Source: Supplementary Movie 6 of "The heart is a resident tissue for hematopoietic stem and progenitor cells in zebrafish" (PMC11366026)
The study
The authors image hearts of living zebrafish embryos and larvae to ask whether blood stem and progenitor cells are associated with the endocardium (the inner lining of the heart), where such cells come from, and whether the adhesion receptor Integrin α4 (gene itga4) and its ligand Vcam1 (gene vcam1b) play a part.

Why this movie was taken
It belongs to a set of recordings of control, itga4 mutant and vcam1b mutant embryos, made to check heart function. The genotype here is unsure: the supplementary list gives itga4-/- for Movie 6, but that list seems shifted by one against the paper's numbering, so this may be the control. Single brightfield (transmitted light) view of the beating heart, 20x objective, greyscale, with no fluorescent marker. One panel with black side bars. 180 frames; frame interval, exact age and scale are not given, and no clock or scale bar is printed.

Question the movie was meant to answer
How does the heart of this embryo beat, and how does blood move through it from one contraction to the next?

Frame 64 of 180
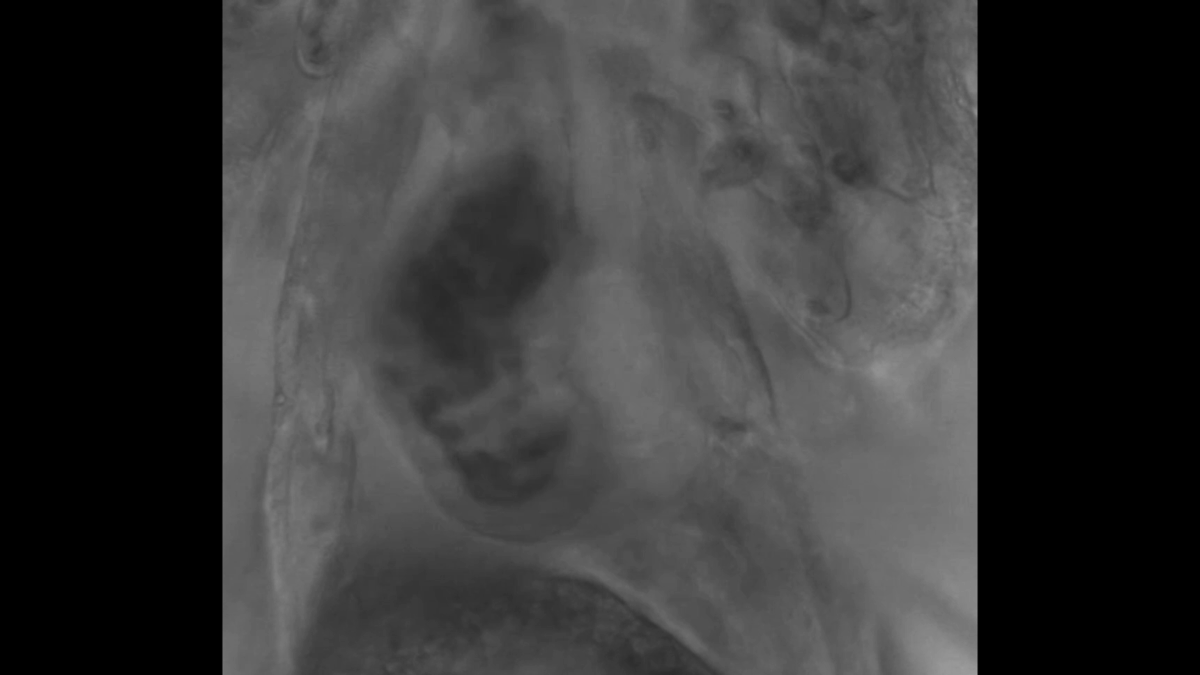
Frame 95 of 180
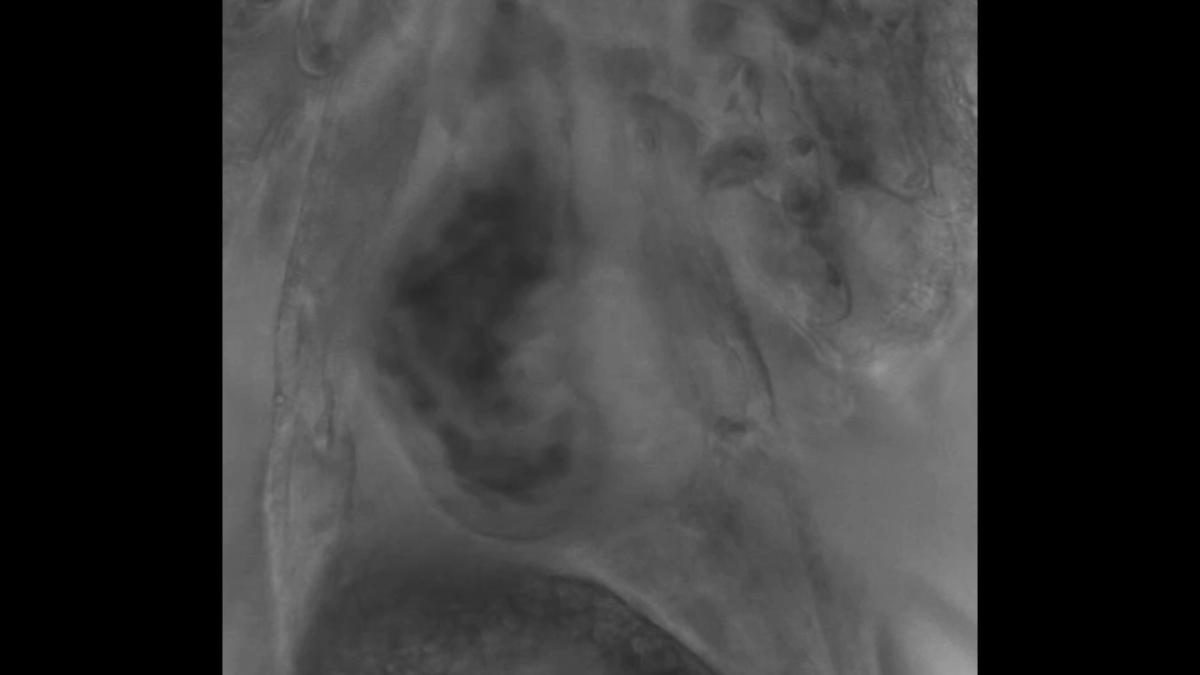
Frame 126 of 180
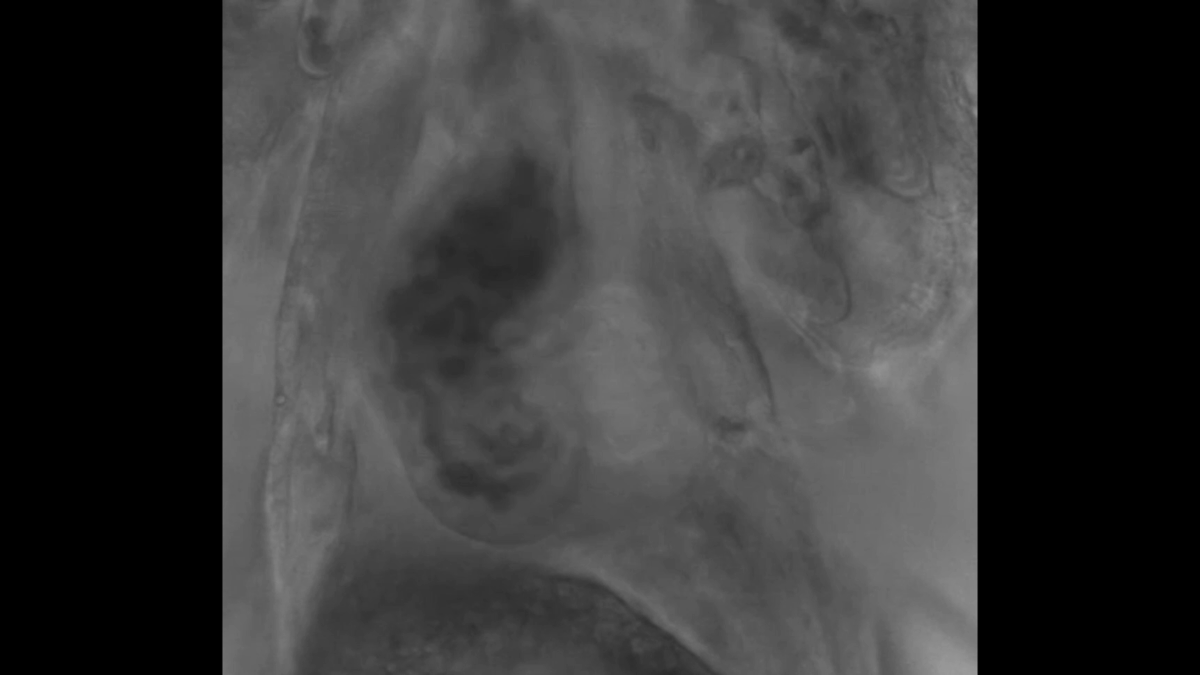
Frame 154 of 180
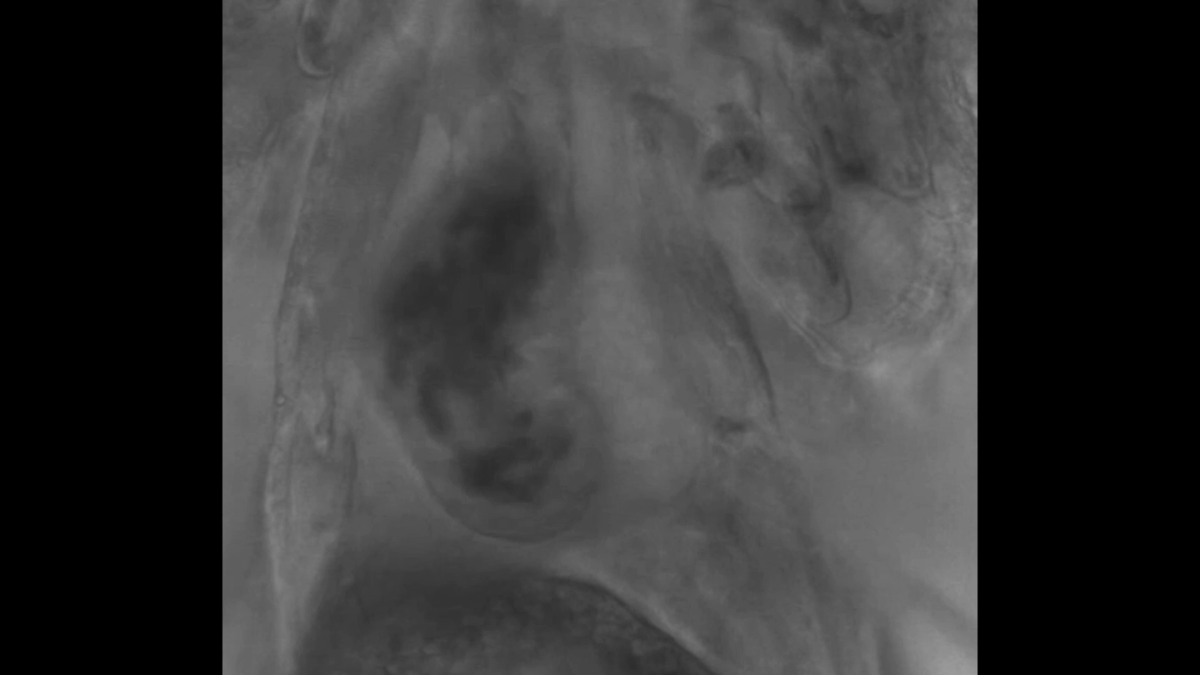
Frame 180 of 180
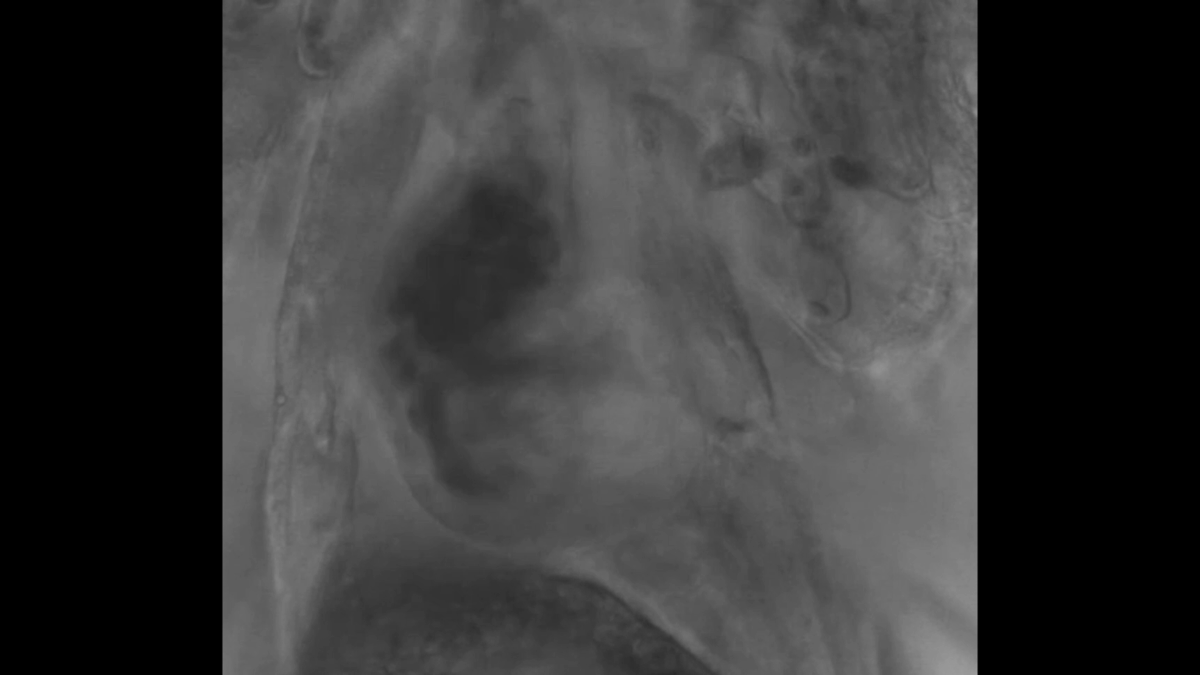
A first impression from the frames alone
A small group of blood cells lags behind at one atrial corner while the rest of the atrium empties. In frame 144 the main atrial pool and canal stream are smeared by motion, but a compact dark clump at the yolkward, outer corner stays sharp, so its cells are probably almost still. Clumps lie at nearly the same corner in frames 128 and 139, and around there in 21, 26, 72, 93 and 98. The corner could be the mouth of the sinus venosus, a low-flow recess, or a site of brief contact with the endocardium. The last option bears on the study's question. The cells look like haemoglobin-rich red cells and the corner appears clear in emptied-atrium frames such as 149, so firm lasting attachment is not shown.

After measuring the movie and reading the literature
Blood cells pause briefly in an atrial corner
In the beating atrium of a young zebrafish, a few dark blood cells in the far lower corner are sometimes still sharp as the squeeze begins, but they are gone by the next frame and no dark cell was seen to stay there from one beat to the next.

Three tests that the adhesion idea needs could not be run: following single cells, seeing contact with the wall, and finding the inlet. The recording takes about 4.5 frames per beat, has no marker and shows one plane of one embryo. Pale stem cells would not be visible, so everything below concerns dark, haemoglobin-rich cells.

The picture is real. In frame 144 a small clump in the lower outer corner of the atrium is as sharp as in slow filling frames while the canal stream is smeared. A detector finds such a clump in 6 of 24 emptying frames, or 11 of 24 at a looser level. It is therefore occasional, and not confined to the corner: at the looser level the lower margin has clumps in 7 of 24.

It is not one long stay. Frames 128 to 144 are almost four beats, with a clear corner between. In the frame after each of six clumps picked by eye the corner is at 5% of full darkness or less. In the clearest frame of each beat no clump is found in 41 of 41 beats. The pattern of cells is alike within a beat (r 0.35) but not in the next (r -0.06, 39 beat pairs). Against this, a stricter test of the darkest patch reached background in only 24 of 41 beats; the rest kept a faint residue, and only 28 of 41 beats include a fully emptied frame.

The corner does lag its lower neighbour (16 of 16 frames) and mostly the top (12 of 16), but not the right margin or the pool. It fills after the pool in 33 of 33 filling frames. That suits a recess far from the outlet, filled late, slow at the start of contraction and then swept out. Slow flow and the exit through the canal are inferred. The filling order argues against an inlet in this plane; one out of plane remains possible.

Movie 7 has a similar lobe that clears on each complete beat; no sharp clump was seen by eye, and the detector has no positive control there. Movie 8 is not testable.

The paper text, Figs 1, 5 and 6 and Supplemental Figs 9 and 11 do not report this; the authors use the movies to say that valves and flow look normal. Red-cell flow in the larval heart, including the atrium, has already been mapped (PMC5946799) and simulated (PMC3751826). What remains is a small description of ordinary flow. Contact shorter than a beat is not excluded, but nothing requires it.

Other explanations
Contact with the endocardium lasting less than a beat: about 5%. It would look the same here; nothing requires it.
Dark cells held over several beats: about 2%. Against: no corner blob in 41 of 41 beats; over the outer atrium, blob score at most 6.6 in 29 of 29 emptied frames, against 10.1-19.1 on eight real clumps; next-beat texture r about 0. For: residue in 17 of 41 beats and one beat pair of 39 with r 0.36. Pale cells without haemoglobin would be invisible in brightfield, so stable stem-cell attachment is untested.
Mouth of the sinus venosus or backflow into it: about 12%. Against: the lower and central atrium darken first, the corner last. An inlet out of this plane is untested, and some dark signal at the lower region may be ventricle or vein overlapping.
Vessel outside the atrium: about 1%; the corner follows the atrial cycle.
Artefact: under 1%; no repeated frames, differing clump shapes.

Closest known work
PMC5946799, opened, passages read: three-dimensional red-cell velocity maps in a heart of about 3 days, with flow through a plane in the atrium. Nearest. Same: red cells as tracers, flow that varies with place and phase. Differs: no outer-corner recess in the passages read.
PMC3751826, opened, passages: simulated embryonic zebrafish heart flow, atrial contraction running from inflow to canal, vortices in the atrium at 110-120 hpf. Differs: results centre on the canal.
PMC3790852, opened, passages: shear in the ventricle, not the atrium.
PMC11366026, opened: stable attachment, mostly ventricular, which is different behaviour.
Left as new: only the description of this corner in one embryo.

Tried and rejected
Persistence across beats: no blob in 41 of 41 beats, but the stricter patch test reached background in only 24 of 41. Carry-over of corner darkness: lag-1 r -0.19, 40 beats. Corner as slowest region: true against the lower margin (16 of 16) and mostly the top (12 of 16), not the right (6 of 16) or pool (1 of 16). Corner as inlet: filling order against (33 of 33). Corner as the only place for clumps: no, lower margin 7 of 24. Movie 7 blob test: no positive control, discarded. Repeated frames: none.

